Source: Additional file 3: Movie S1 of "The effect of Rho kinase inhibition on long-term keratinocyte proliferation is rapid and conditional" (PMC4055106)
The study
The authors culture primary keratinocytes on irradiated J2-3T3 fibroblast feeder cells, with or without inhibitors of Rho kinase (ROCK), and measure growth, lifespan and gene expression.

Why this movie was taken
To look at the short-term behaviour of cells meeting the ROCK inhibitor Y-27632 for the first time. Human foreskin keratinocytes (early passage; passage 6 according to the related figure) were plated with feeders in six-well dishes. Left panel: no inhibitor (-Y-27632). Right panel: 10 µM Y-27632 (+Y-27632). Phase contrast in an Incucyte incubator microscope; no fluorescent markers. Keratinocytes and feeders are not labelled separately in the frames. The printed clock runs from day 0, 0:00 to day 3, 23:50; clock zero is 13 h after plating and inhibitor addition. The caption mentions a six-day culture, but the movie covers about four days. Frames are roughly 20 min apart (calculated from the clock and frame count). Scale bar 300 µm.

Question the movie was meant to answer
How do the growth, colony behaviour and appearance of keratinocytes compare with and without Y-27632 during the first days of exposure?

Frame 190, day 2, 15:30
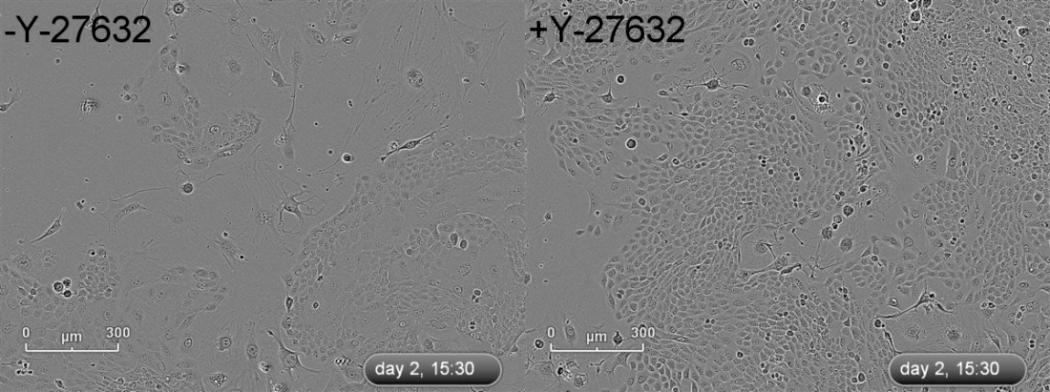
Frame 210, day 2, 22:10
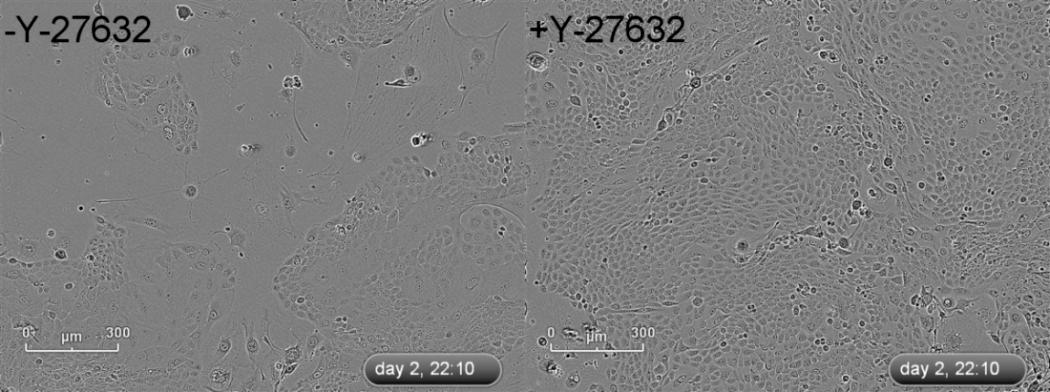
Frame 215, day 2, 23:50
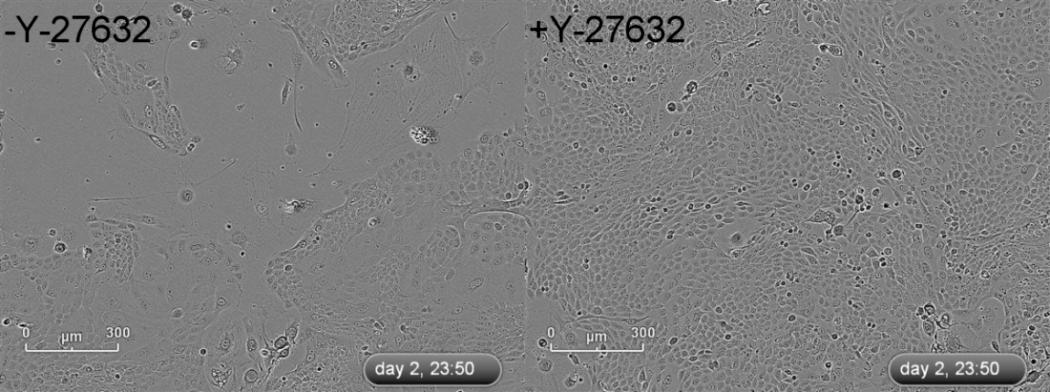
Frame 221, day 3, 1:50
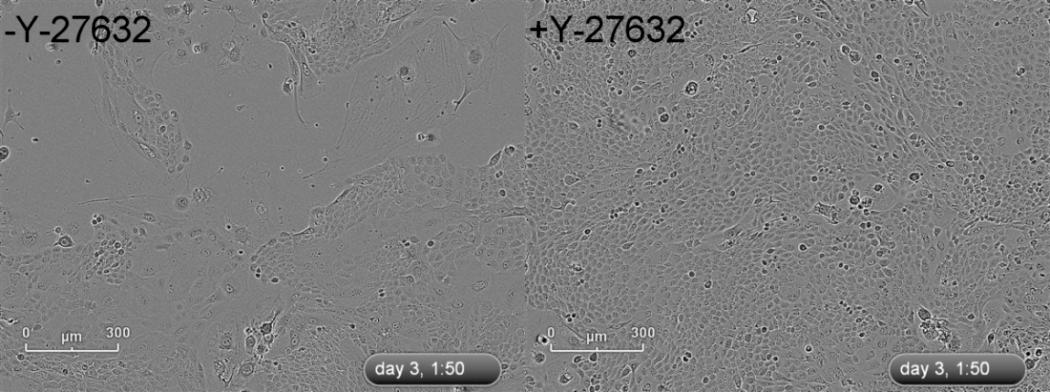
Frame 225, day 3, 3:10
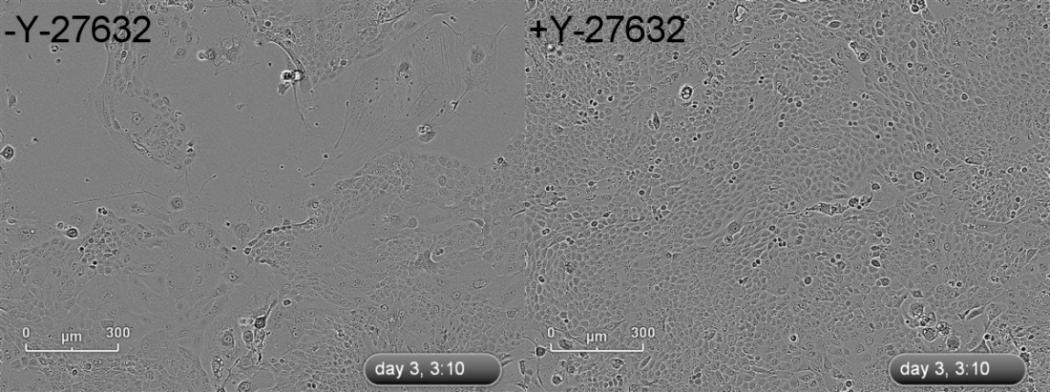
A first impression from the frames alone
A zone of tightly packed keratinocytes crosses the ROCK-inhibited sheet, leaves larger cells behind it, then seems to rebound from the seam. Seen: small crowded cells fill the upper part of the sheet by frame 188. By frames 204-212 the fine packing lies near the lower seam and clearer, larger polygons occupy the region it left. It is most crowded beside the seam at frames 215-225. From about frames 225-239 fine packing reappears progressively back up the outer side. My earlier notes described only the downward pass, with the packing moving farther than the cells. Known: density and strain waves in epithelia are usually linked to active contractility and mechanochemical feedback. Inference: a compression wave may persist, and perhaps reflect at a boundary, with ROCK inhibited. The return leg is less certain, because new divisions, inflow or a focus change could also make the texture finer.

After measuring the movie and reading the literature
Colliding skin-cell colonies launch a crowding pulse
In one filmed event, after two masses of human skin cells grown with a ROCK inhibitor appear to meet, cells crowd at the contact, the flow reverses, and a zone of crowding runs back through the sheet two to four times faster than the cells, leaving stretched cells behind before the region crowds again.

Limits first: this is one event in one field, the return leg is only partly there, and cause and mechanism cannot be tested from one phase-contrast movie.

Keratinocyte colonies spread until they meet neighbours. In the ROCK-inhibited panel, tissue in the upper right moves up at 32-34 um/h toward a mass in the top-right corner that slows from 33 to 4 um/h and stops. The gap closes around frames 171-183.

Cells crowd at the contact; texture frequency, a stand-in for density, peaks there at frame 188. Flow then reverses and the crowded patch opens into large polygons by frame 204. The crowding peak moves down the sheet at about 100 um/h in 3 of 3 texture strips. A compression band measured from flow alone descends at 79-91 um/h in 2 of 4 strips on full-length fits, and 3 of 4 with a shorter window. Cells peak at 23-46 um/h. The decisive test follows the material: of 27 dense parcels, 20 could be tracked; all 20 decompressed and none reached the new crowded zone. The crowding passes through the cells. Texture change tracks flow compression (r 0.95), which argues against focus, although its size is smaller than flow predicts.

The return is less than a rebound. Flow compression climbs from the seam in 2 of 4 strips, but the texture front does so in only 1 of 3, and the topmost row refines earlier. Cells near the top still flow down while those by the seam have nearly stopped, which looks like a pile-up behind a halt. Sheet-wide crowding contributes. Reflection is possible, not shown.

I favour a collision-triggered compression pulse followed by a stopping front; a spontaneous oscillation remains possible. A front detector gives 24 of 1440 overlapping windows in the treated panel, nearly all from this event, and 2 in the untreated panel, which was less confluent; no drug effect is claimed. Y-27632 at 10 uM need not abolish all contractility.

The source reports confluence and packing, not flow or waves (text; Figure 5; Additional file 2). The nearest opened paper, PMC9276766, shows velocity reversal after MDCK collisions; faster-than-cell waves from free edges are also known. What remains is a large density pulse after contact in human keratinocytes with ROCK inhibitor present: a new case of a known kind, on a limited open-access search.

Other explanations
1) The same small cells travel with the zone: rejected for the downward leg; 20 of 20 tracked parcels decompressed and none reached the new zone; 7 of 27 were lost. About 5%.
2) Focus or sharpness change: unlikely; flow divergence independently predicts texture change (r 0.95, 0.80) and the left-middle control changes little over f172-204. Focus itself was not recorded. About 3%.
3) Overall crowding explains the second rise: contributes, about 90%; left-middle and bottom also rise over f212-236 (0.192 to 0.200, 0.196 to 0.212), and over the right half the proxy rises 0.09 with flow compression -0.04. Not the whole cause: upper-right compression is 0.33.
4) Fine cells entering from the top: contributes to the topmost strip.
5) Spontaneous oscillation not triggered by contact: about 20%; timing fits contact but with one event this cannot be excluded.

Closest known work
Nearest opened: PMC9276766 (passages): MDCK monolayer collisions with velocity and density kymographs. Same: cells near the boundary reverse velocity shortly after collision, and flow follows density gradients. Differs: millimetre rectangles; blebbistatin reduced boundary displacement; passages read describe no fast density pulse with a second compression, and no ROCK inhibition. It cites Rodriguez-Franco 2017 for deformation waves long after collision (not opened; may be closer).
PMC5990758 (passages): velocity waves about 10 times cell speed from a free front, tiny density amplitude; no collision.
PMC4109844 (passages): backward acceleration and stretching waves from a wound edge; no collision.
PMC6131553 (passages): coordinated migration in confluent human keratinocytes; no travelling density pulse in passages read.
PMC6934852 (abstract only): ROCK blockade impairs keratinocyte migration, unlike the brisk flow here.
Left as new: a large density pulse after contact in primary human keratinocytes with Y-27632 present, one event.

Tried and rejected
Cell counts by local minima did not separate crowded from sparse patches (67 vs 58); replaced by texture frequency plus flow. First PIV was corrupted by sideways jumps; redone. Times of sparsest packing gave no usable speed (r -0.24 to 0.69). Full-length fits failed in 2 of 4 strips on each leg. The -Y comparison is weak: not confluent in the same window; slanted bands visible by eye, 2 rule hits. Dependence on the inhibitor is not claimed.

